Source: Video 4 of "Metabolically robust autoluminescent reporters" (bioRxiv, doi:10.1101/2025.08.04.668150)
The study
The authors give plants the fungal bioluminescence pathway, so they make their own luciferin and glow without added substrate. Light depends on both gene expression and metabolism, so they co-express two luciferases that share one substrate but emit different colours, and test the colour ratio as a readout of promoter activity.

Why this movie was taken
It tests a hormone reporter in whole transgenic Arabidopsis thaliana infiltrated with the bacterium Pseudomonas savastanoi; a companion movie shows buffer infiltration. Green luciferase Luz533 is driven by the jasmonic-acid-sensitive promoter pORCA3; red-shifted Luz593 is the reference, driven by the constitutive promoter pMinSyn108. Panels, left to right: luminescence at 520 nm, luminescence at 580 nm (colour bar 0 to 600, units not given), and ratio 520/580 (colour bar 0 to 1). Colours are false colour. White arrows in the ratio panel are not explained. The printed clock runs from 0 to 210 min over 11 frames, although the caption says 76 hours. No scale bar.

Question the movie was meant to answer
Do the 520 nm signal, the 580 nm signal and their ratio change after bacterial infiltration, and if so where and when?

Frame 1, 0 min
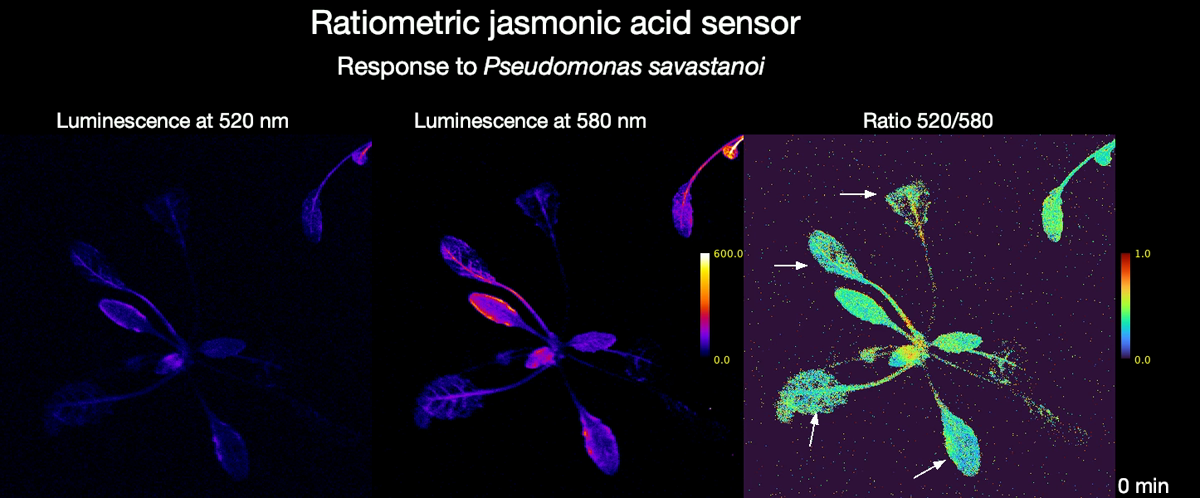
This Arabidopsis rosette makes its own light: its cells build fungal luciferin from caffeic acid, and two luciferases oxidise it using oxygen. Because Luz533 and Luz593 share that substrate, metabolic differences should largely cancel in the 520/580 ratio, leaving mainly pORCA3 activity relative to pMinSyn108. In jasmonate signalling generally, JA-Ile drives COI1-dependent destruction of JAZ repressors, freeing MYC-type activators, which the ORCA3 promoter binds [PMC13376918]. The experiment asks whether bacteria in the leaf trigger this, locally or in distant leaves; infiltration also wounds, so the buffer companion matters.

At 0 min the reporter is already on at a basal level. The reference outshines the jasmonate reporter almost everywhere, and most blades sit at a ratio of roughly 0.3–0.45. Both signals are strong in the young central leaf and along one unarrowed leaf's margins, midribs and petioles, probably reflecting local substrate supply. The ratio is higher at the rosette centre, at the base of some petioles and along the lower midrib of the uppermost arrowed leaf (about 0.65–0.7), suggesting greater basal pORCA3 activity there or a response already begun; in the faintest tissue it is mostly noise. The four arrowed leaves, probably those infiltrated, show no ratio rise across their blades, and the lowest is the lowest of all at about 0.34. Several have dim tissue between brighter veins, which could reflect leaf age or fluid-filled air spaces.

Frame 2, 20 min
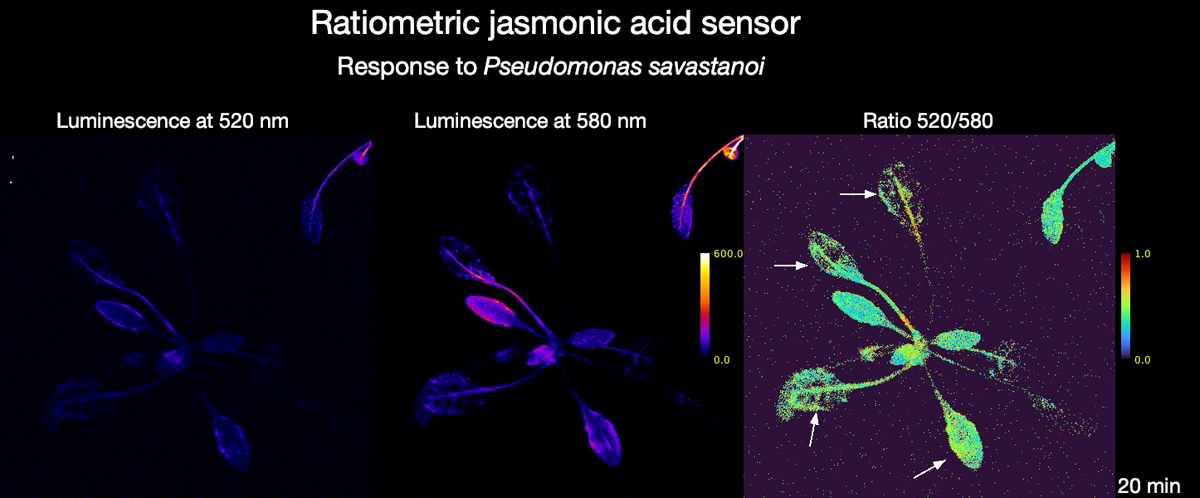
The arrowed leaves begin to separate from the rest of the rosette, mainly because their reference light falls more than their jasmonate-reporter light. In the lowest arrowed leaf the ratio climbs across the whole blade, from about 0.34 to 0.44: Luz593 drops by about a quarter while Luz533 holds or rises slightly. In the two left-hand arrowed blades Luz593 drops by about 40% and Luz533 by less, giving small patchy ratio gains, partly noise because their tissue is now so dim. The uppermost leaf's midrib stays raised. Unarrowed blades stay near their starting ratios. Early local pORCA3 induction is possible, but relative loss of reference output explains much of the change, and injury from infiltration could do the same.

Luz593 also falls by roughly 15–30% in unarrowed leaves and the young central leaf, where 520 nm light falls too, so shared luciferin supply or another metabolic input has probably dropped. The neighbouring plant's blade dims only slightly and its base brightens, which argues against a camera-wide change.

Twenty minutes would be fast for transcription and luciferase synthesis; if the 76-hour caption is right, frames are hours apart and induction is easier to explain.

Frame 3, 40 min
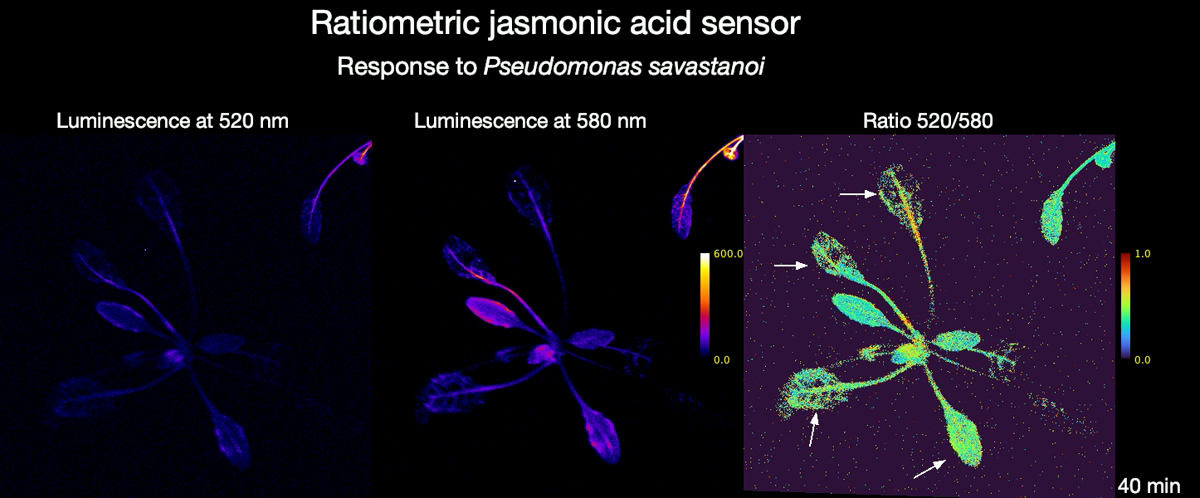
The jasmonate reporter's bias remains strongest along the main vein of the uppermost arrowed leaf, and more of that vein now shows it. The lower midrib was already near 0.65–0.7 at the start; the mid-blade stretch has crept up to just above 0.6, and a nearly continuous raised track now runs down the petiole. Both luciferases brighten in the midrib and petiole by similar factors, so more luciferin or better light escape explains most of this change, while the persistent high ratio fits greater pORCA3 activity in or around the vasculature. In Arabidopsis generally, vascular tissue makes and relays jasmonates. The petiole was too faint before to tell whether activity spread along it or simply became detectable.

The lowest arrowed leaf keeps a modestly raised ratio across its blade, about 0.44, while its petiole brightens in both luciferases. The other two arrowed blades remain patchy, with no further rise. Unarrowed blades hold near baseline, so no systemic response is evident, and the rosette-wide dimming has not continued. Wounding remains an alternative trigger.

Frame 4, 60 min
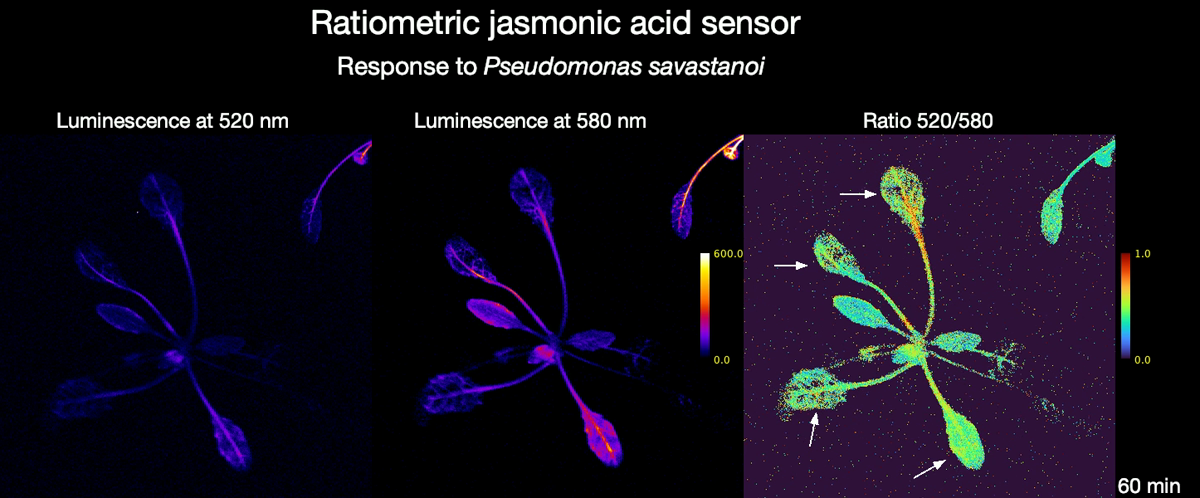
The infiltrated leaves now make more light overall, and this output is largely separate from the jasmonate response. In the lowest arrowed leaf, Luz593 doubles through the midrib and blade and Luz533 doubles with it, so the blade ratio stays at about 0.44. A shared input, probably luciferin supply, therefore accounts for that brightening. In earlier plants with a constitutive luciferase, infiltration sites also brightened quickly, likely because phenylpropanoid metabolism is activated [PMC13376918]; higher expression of both luciferases is also possible. The unarrowed leaves and neighbouring plant show no comparable surge.

The uppermost arrowed leaf surges too, at least doubling both signals, and its blade as a whole sits near 0.5. What sets it apart is the vein: the midrib and upper petiole hold about 0.7 and the raised zone broadens around the lower midrib, supporting stronger pORCA3 activity there. Its petiole is now traceable to the rosette centre, with the ratio falling toward the crown; brighter light makes this readable but does not prove a travelling signal. The other two arrowed blades brighten slightly and remain patchy, and unarrowed blades stay near baseline, so the response still looks local.

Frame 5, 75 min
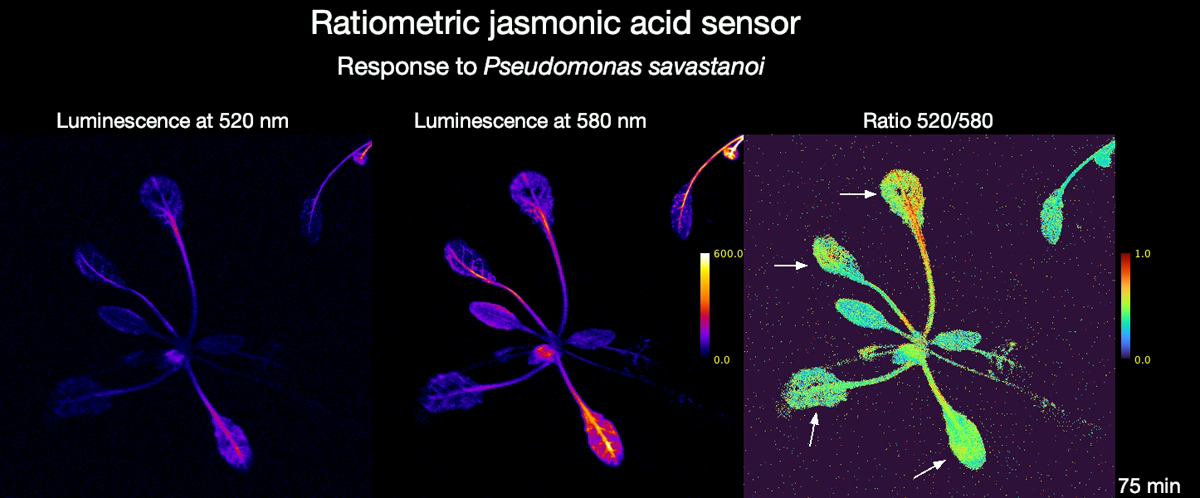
The jasmonate response in the uppermost arrowed leaf begins to extend from the midrib into the blade. The blade's typical ratio climbs from about 0.5 to 0.57, with higher values still concentrated along the midrib and upper petiole (0.7–0.8), while both luciferases brighten through the main vein, basal side veins and petiole. Luz533 gains only slightly on Luz593 as both rise by about three quarters, so extra luciferin supplies most of the new light and pORCA3 activity probably adds a little on top. Small dark gaps beside the midrib could be injured or infiltrated tissue, but the movie cannot tell which.

The lowest arrowed leaf brightens by half again along its veins and blade, yet its ratio remains near 0.45, so its surge still looks metabolic or shared. The upper-left arrowed leaf gains a faint speckled high-ratio patch in its distal half; the remaining arrowed blade stays modest.

Luz593 dims slightly in the nearest unarrowed leaf, whose ratio stays low, so jasmonate output still looks local to the arrowed leaves.

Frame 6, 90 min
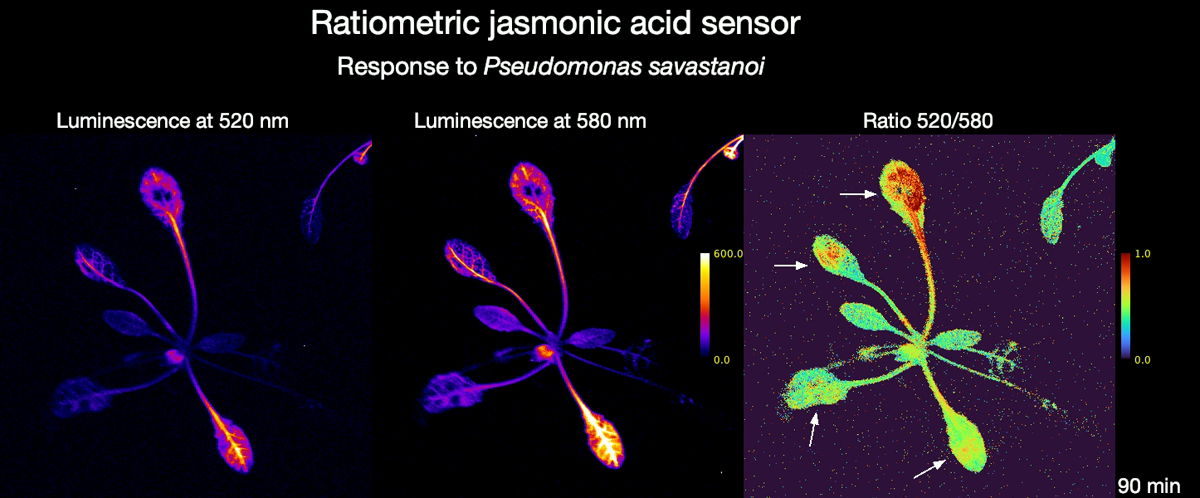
The uppermost arrowed leaf has switched its jasmonate reporter up strongly, the largest single step so far. Luz533 nearly triples and lights the whole blade, midrib and upper petiole; the blade's typical ratio jumps from about 0.57 to 0.74 and reaches 0.9–1.0 on one side of the midrib. The reference rises too, but less, so pORCA3 induction and greater shared substrate supply probably act together. The ratio still falls down the petiole toward the crown, giving no sign of a signal entering the rosette.

The dark gaps beside the midrib now read clearly as a pair flanking it, dim in both luciferases; a similar pair appears in the lower-left arrowed leaf. These could be syringe-damaged tissue, so wounding remains a plausible contributor.

The upper-left leaf follows more weakly, with Luz533 brightening its vein network and high ratios in a patch inside the distal half of the blade. The lowest leaf brightens greatly in both channels and its ratio edges up from about 0.45 to 0.51, so its surge is mainly shared. The young central leaf brightens in both. The nearest unarrowed leaf's ratio rises slightly, from about 0.37 to 0.42, without brightening; the neighbouring plant shows a step of similar size, so part of this is probably common to the field and not a systemic jasmonate response.

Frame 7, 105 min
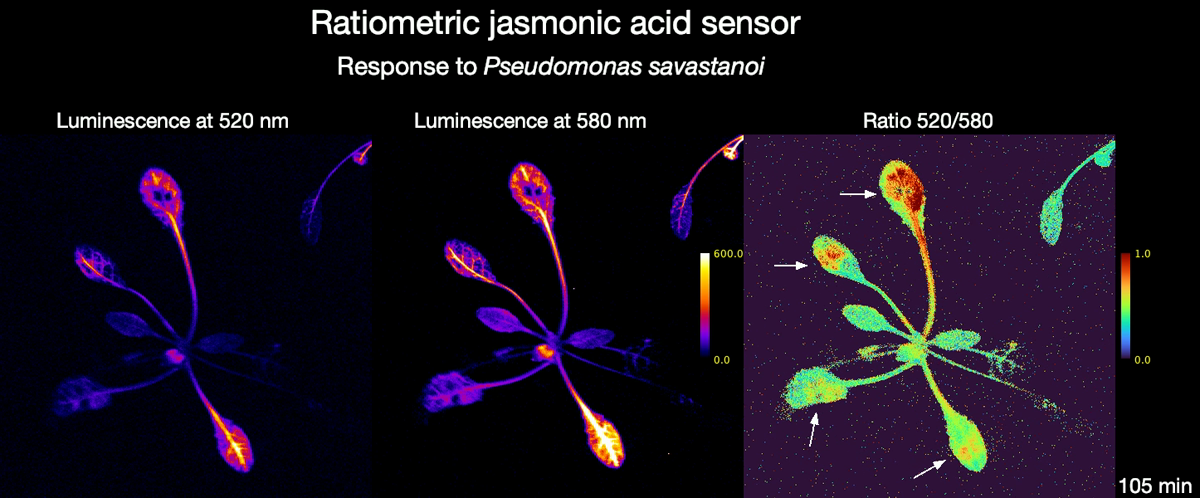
The jasmonate response holds in the infiltrated leaves while their shared light surge reaches a plateau or is still building. In the lowest arrowed leaf both luciferases stay at their highest level, with Luz593 still near the top of its scale through the veins, and the blade ratio is unchanged at about 0.5. Two small patches of higher ratio now stand out on either side of its mid-blade vein, so some local pORCA3 induction is showing through a response that is otherwise mostly metabolic.

The uppermost leaf brightens a little further in both luciferases with its typical ratio steady in the low 0.7s and 0.9–1.0 on one side of the midrib, so induction persists alongside rising output. The upper-left leaf's midrib brightens and its high-ratio patch becomes more pronounced in the distal half, while its base and petiole stay low. The lower-left leaf gains modest light with little ratio change.

The paired dark spots stay put, fitting fixed tissue damage. The crown and unarrowed leaves show no further ratio rise, so strong jasmonate output remains local.

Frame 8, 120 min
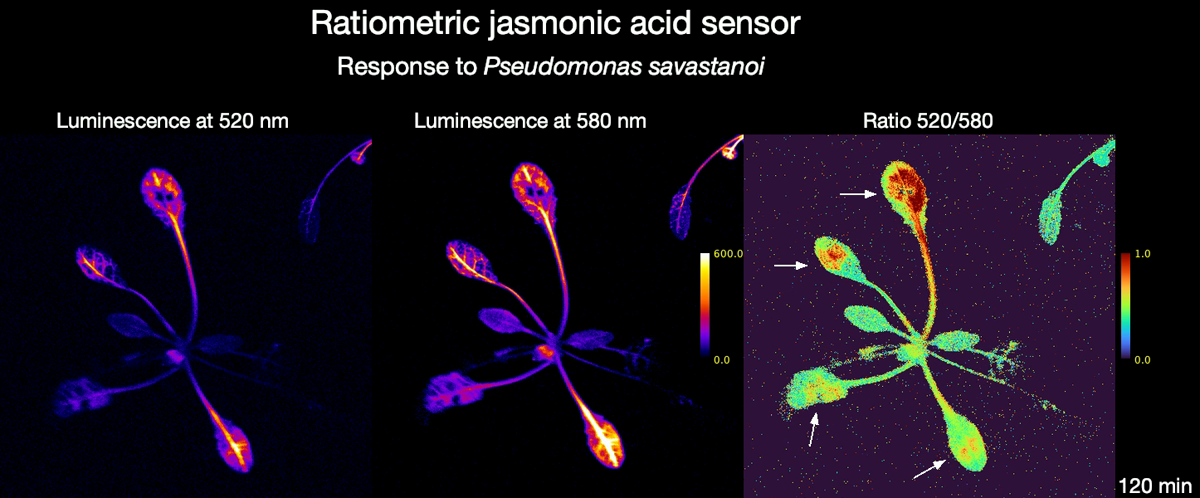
The leaves begin to part company in light output while the jasmonate response consolidates where it already was. The lowest leaf has passed its peak: Luz593 and Luz533 both fall by about a tenth across the blade and petiole, most in the basal half of the blade, and the ratio stays near 0.5 with its two mid-blade patches intact. A matched fall in both reporters points to shared luciferin supply, not to a change in promoter balance.

The uppermost leaf's total light is nearly steady, but its ratio edges upward, with more of one side of the blade above 0.9. Luz533 gains slightly in the upper petiole while the reference there is flat, so this small gain looks more like pORCA3 activity than luciferin. The petiole stays raised much of the way toward the crown, lower with distance, without clearly extending further. Jasmonate or a wound-type signal in the vasculature could produce that gradient, as could local induction in petiole cells. The upper-left leaf intensifies its high-ratio patch in the distal blade, and its side veins brighten.

The young central leaf dims in both channels, pointing to lower shared supply there. Unarrowed blades show no further ratio rise, so any export from the infiltrated leaves has not produced a clear systemic response.

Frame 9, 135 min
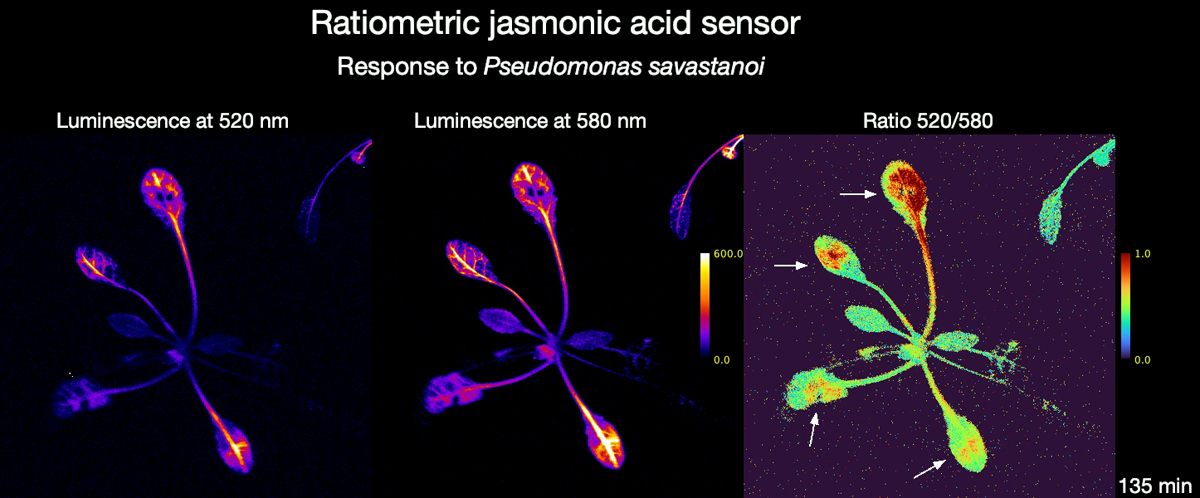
The jasmonate response is deepening where it already existed, even as luciferin supply appears to level off or fall. In the uppermost leaf the ratio is at or near the top of its scale across most of one side of the blade, so any further pORCA3 induction there would be hidden. Across the blade Luz533 holds while the reference weakens slightly, which fits continued promoter activity, though loss of reference expression could contribute. In its upper petiole both luciferases dim, by about 15–20%, and the high ratio persists, so there falling supply is the simpler reading.

The upper-left leaf strengthens its distal patch beside the midrib and its side veins brighten, but its base and petiole stay low, so induction remains confined within the blade. The lower-left leaf, until now the weakest responder, shows a clearer raised ratio in its basal half, about 0.53, beside the fixed dark spots. The lowest leaf continues to dim in both luciferases, with its mid-blade patches slightly stronger and little change elsewhere.

The young central leaf dims further without a ratio rise, and the unarrowed blades fade with their ratio unchanged, so a systemic response is still not visible.

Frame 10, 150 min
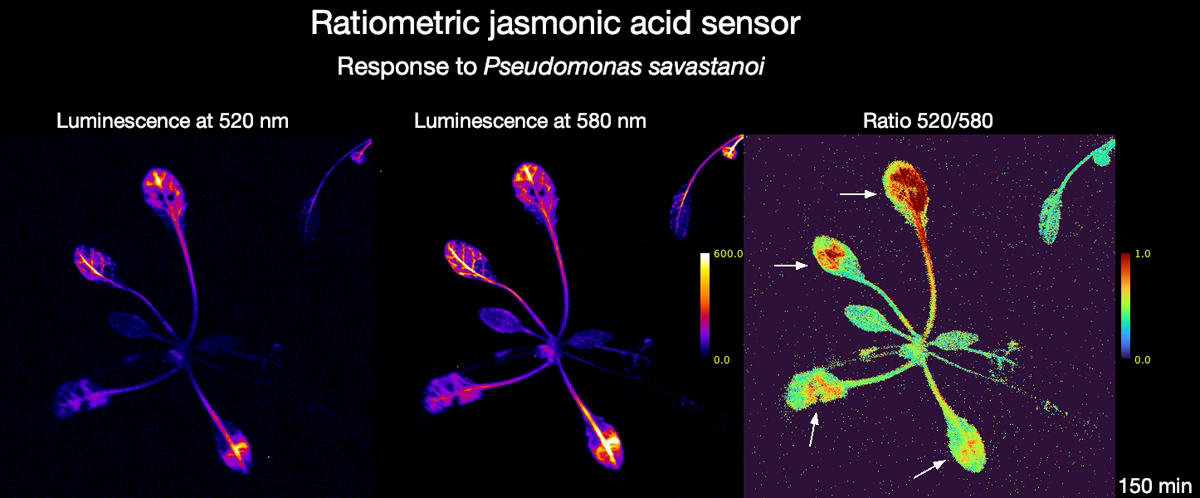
The uppermost arrowed leaf is now losing light while keeping its jasmonate-reporter bias. Luz593 falls clearly along the lower midrib and petiole, and Luz533 dims there too, yet the ratio stays high through the blade and petiole. A drop in shared luciferin supply explains this most simply, with little change in the balance of the two luciferases. Because that balance reflects accumulated protein, a persistent high ratio need not mean pORCA3 is still rising; slow luciferase turnover could preserve it.

The two left-hand leaves are out of step. In the upper-left leaf the side veins and blade brighten in both channels around its high-ratio patch, so its shared surge is still building. In the lower-left leaf the jasmonate response becomes unmistakable: the basal half climbs to about 0.59 beside the dark spots as Luz533 rises against a flat reference, which shared substrate alone would not do. Its distal blade stays near 0.43, so this is a sharply local induction and a late one. The lowest leaf's petiole and lower midrib dim, while raised-ratio patches in its blade persist.

The young central leaf fades further, and unarrowed blades show no further ratio rise, so induction still looks local.

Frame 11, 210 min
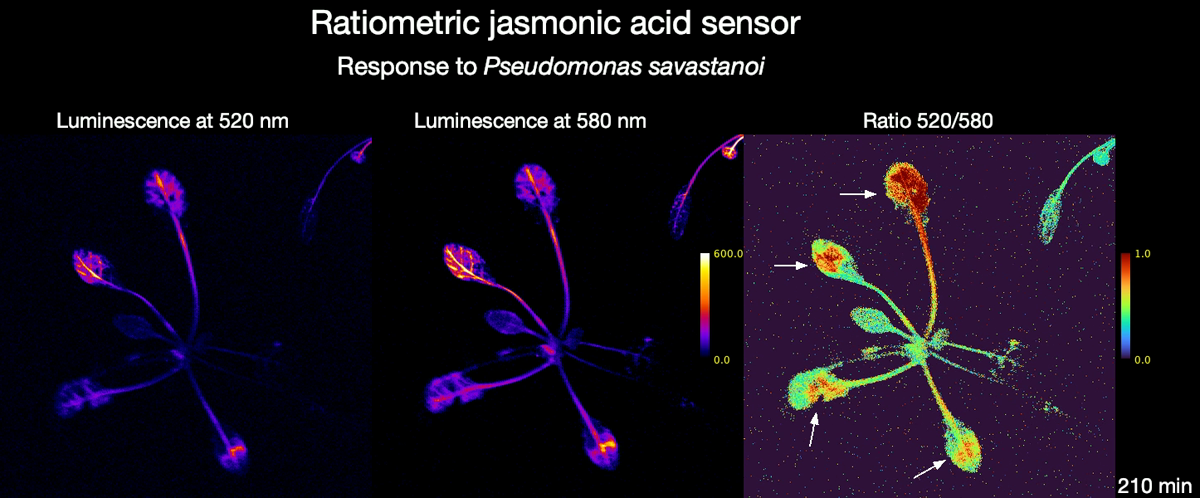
The infiltrated leaves end out of phase: light production is collapsing in some while the jasmonate-reporter bias outlasts it. In the lowest leaf, both luciferases fall by more than half along the petiole, midrib and much of the blade, leaving one bright mid-blade side vein within tissue where the ratio remains raised. The uppermost blade loses over a third of its light in both channels, and its low-ratio basal margins fade almost from view; what remains sits near the top of the ratio scale, and the petiole stays high down most of its length, with one short stretch bright in both luciferases. Falling luciferin supply, or declining cell health, would dim both; persistent Luz533 protein could preserve the ratio without new induction, and loss of the low-ratio margins itself raises the blade's typical value.

The upper-left leaf stays bright through its veins with its distal response intact or slightly broader, and the lower-left keeps its basal patch at about 0.6 as it dims. Unarrowed blades fade without a further ratio rise, so the strong response remained local; buffer controls must separate bacteria from wounding.

One unarrowed leaf beside the crown looks foreshortened, probably lifted by normal leaf movement, which fits an interval of an hour or longer.

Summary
This Arabidopsis plant makes its own luciferin, which Luz533 (jasmonate-sensitive pORCA3) and Luz593 (constitutive reference) share, so total light largely follows substrate supply while the 520/580 ratio mainly follows relative luciferase abundance. At 0 min most blades sit near 0.3–0.45, though the uppermost arrowed leaf's lower midrib is already about 0.65–0.7. By 20 min the arrowed, presumably infiltrated, leaves show small ratio rises, largely because reference light falls. The uppermost leaf's blade responds at 75–90 min, its typical ratio jumping from 0.57 to 0.74 and reaching 0.9–1.0 on one side; its petiole stays high afterwards. The upper-left leaf develops a distal patch from 75–90 min, the lowest leaf two small mid-blade patches from about 105 min, and the lower-left a basal patch at 135–150 min. Light output runs on a separate schedule: the lowest leaf surges in both channels with little ratio gain, peaks at 90–105 min, then fades; the uppermost fades from about 135 min, while the upper-left remains bright at 210 min. Raised ratios outlast falling light. Unarrowed blades stay near 0.4. These are printed times; a 76-hour caption would make the real course much slower.

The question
Partly answered. Both signals and the ratio change within arrowed leaves. Both luciferases surge in the lowest leaf at 60–90 min, whereas the ratio rises most in the uppermost leaf at 75–90 min, persisting through 210 min. Smaller patches appear in the upper-left leaf by 90 min, the lowest by 105 min and the lower-left by 135–150 min. Unarrowed blades show only a step of about 0.05 at 90 min, partly shared with the neighbouring plant, so no clear systemic response is visible. In the buffer movie the arrowed leaves also brighten several-fold, so the light surge does not need bacteria. Their typical ratio stays near 0.4–0.5, with a local patch of about 0.6 in the brightest leaf, so the uppermost and upper-left responses here exceed buffer while the other two are close to it. That is one plant per treatment. Earlier jasmonate reporters given *P. savastanoi* responded mainly to wounding [PMC13376918]. The arrows are unexplained, the clock conflicts with the caption, and scale saturation hides further increases.

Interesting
1. Light surge and promoter response separate between leaves: the lowest brightens greatly at 90 min near 0.5, while much of one side of the uppermost approaches 1.0. Infiltration may raise caffeic acid supply independently of jasmonate; lines with a constitutive luciferase also brighten at infiltration sites [PMC13376918]. The separation is clear; the cause is uncertain. Measure caffeic acid and luciferin, and both luciferase transcripts, leaf by leaf.

2. The uppermost blade responds mainly on one side of its midrib, and its raised ratio extends down the petiole but fades before the crown. This could reflect where inoculum entered, a vascular signal that weakens with distance, or a diffusing bacterial jasmonate mimic; a soybean pathovar of *P. savastanoi* expresses coronatine genes [PMC8559602], but this strain is not described. I am fairly sure of the pattern, not of signal movement. Co-infiltrate a tracer, map bacteria, and repeat in *aos* plants, which cannot make jasmonate but still sense coronatine, and in *coi1* plants, which sense neither.

3. The nearest unarrowed leaf dims steadily to about a quarter of its starting light, and the young central leaf dips, recovers at 75–105 min, then fades. Resources or defence priorities may shift, but light conditions, ageing or the clock could explain it; the neighbour's blade also more than halves. Confidence is low. Compare untouched and buffer-treated plants over matched, verified times.

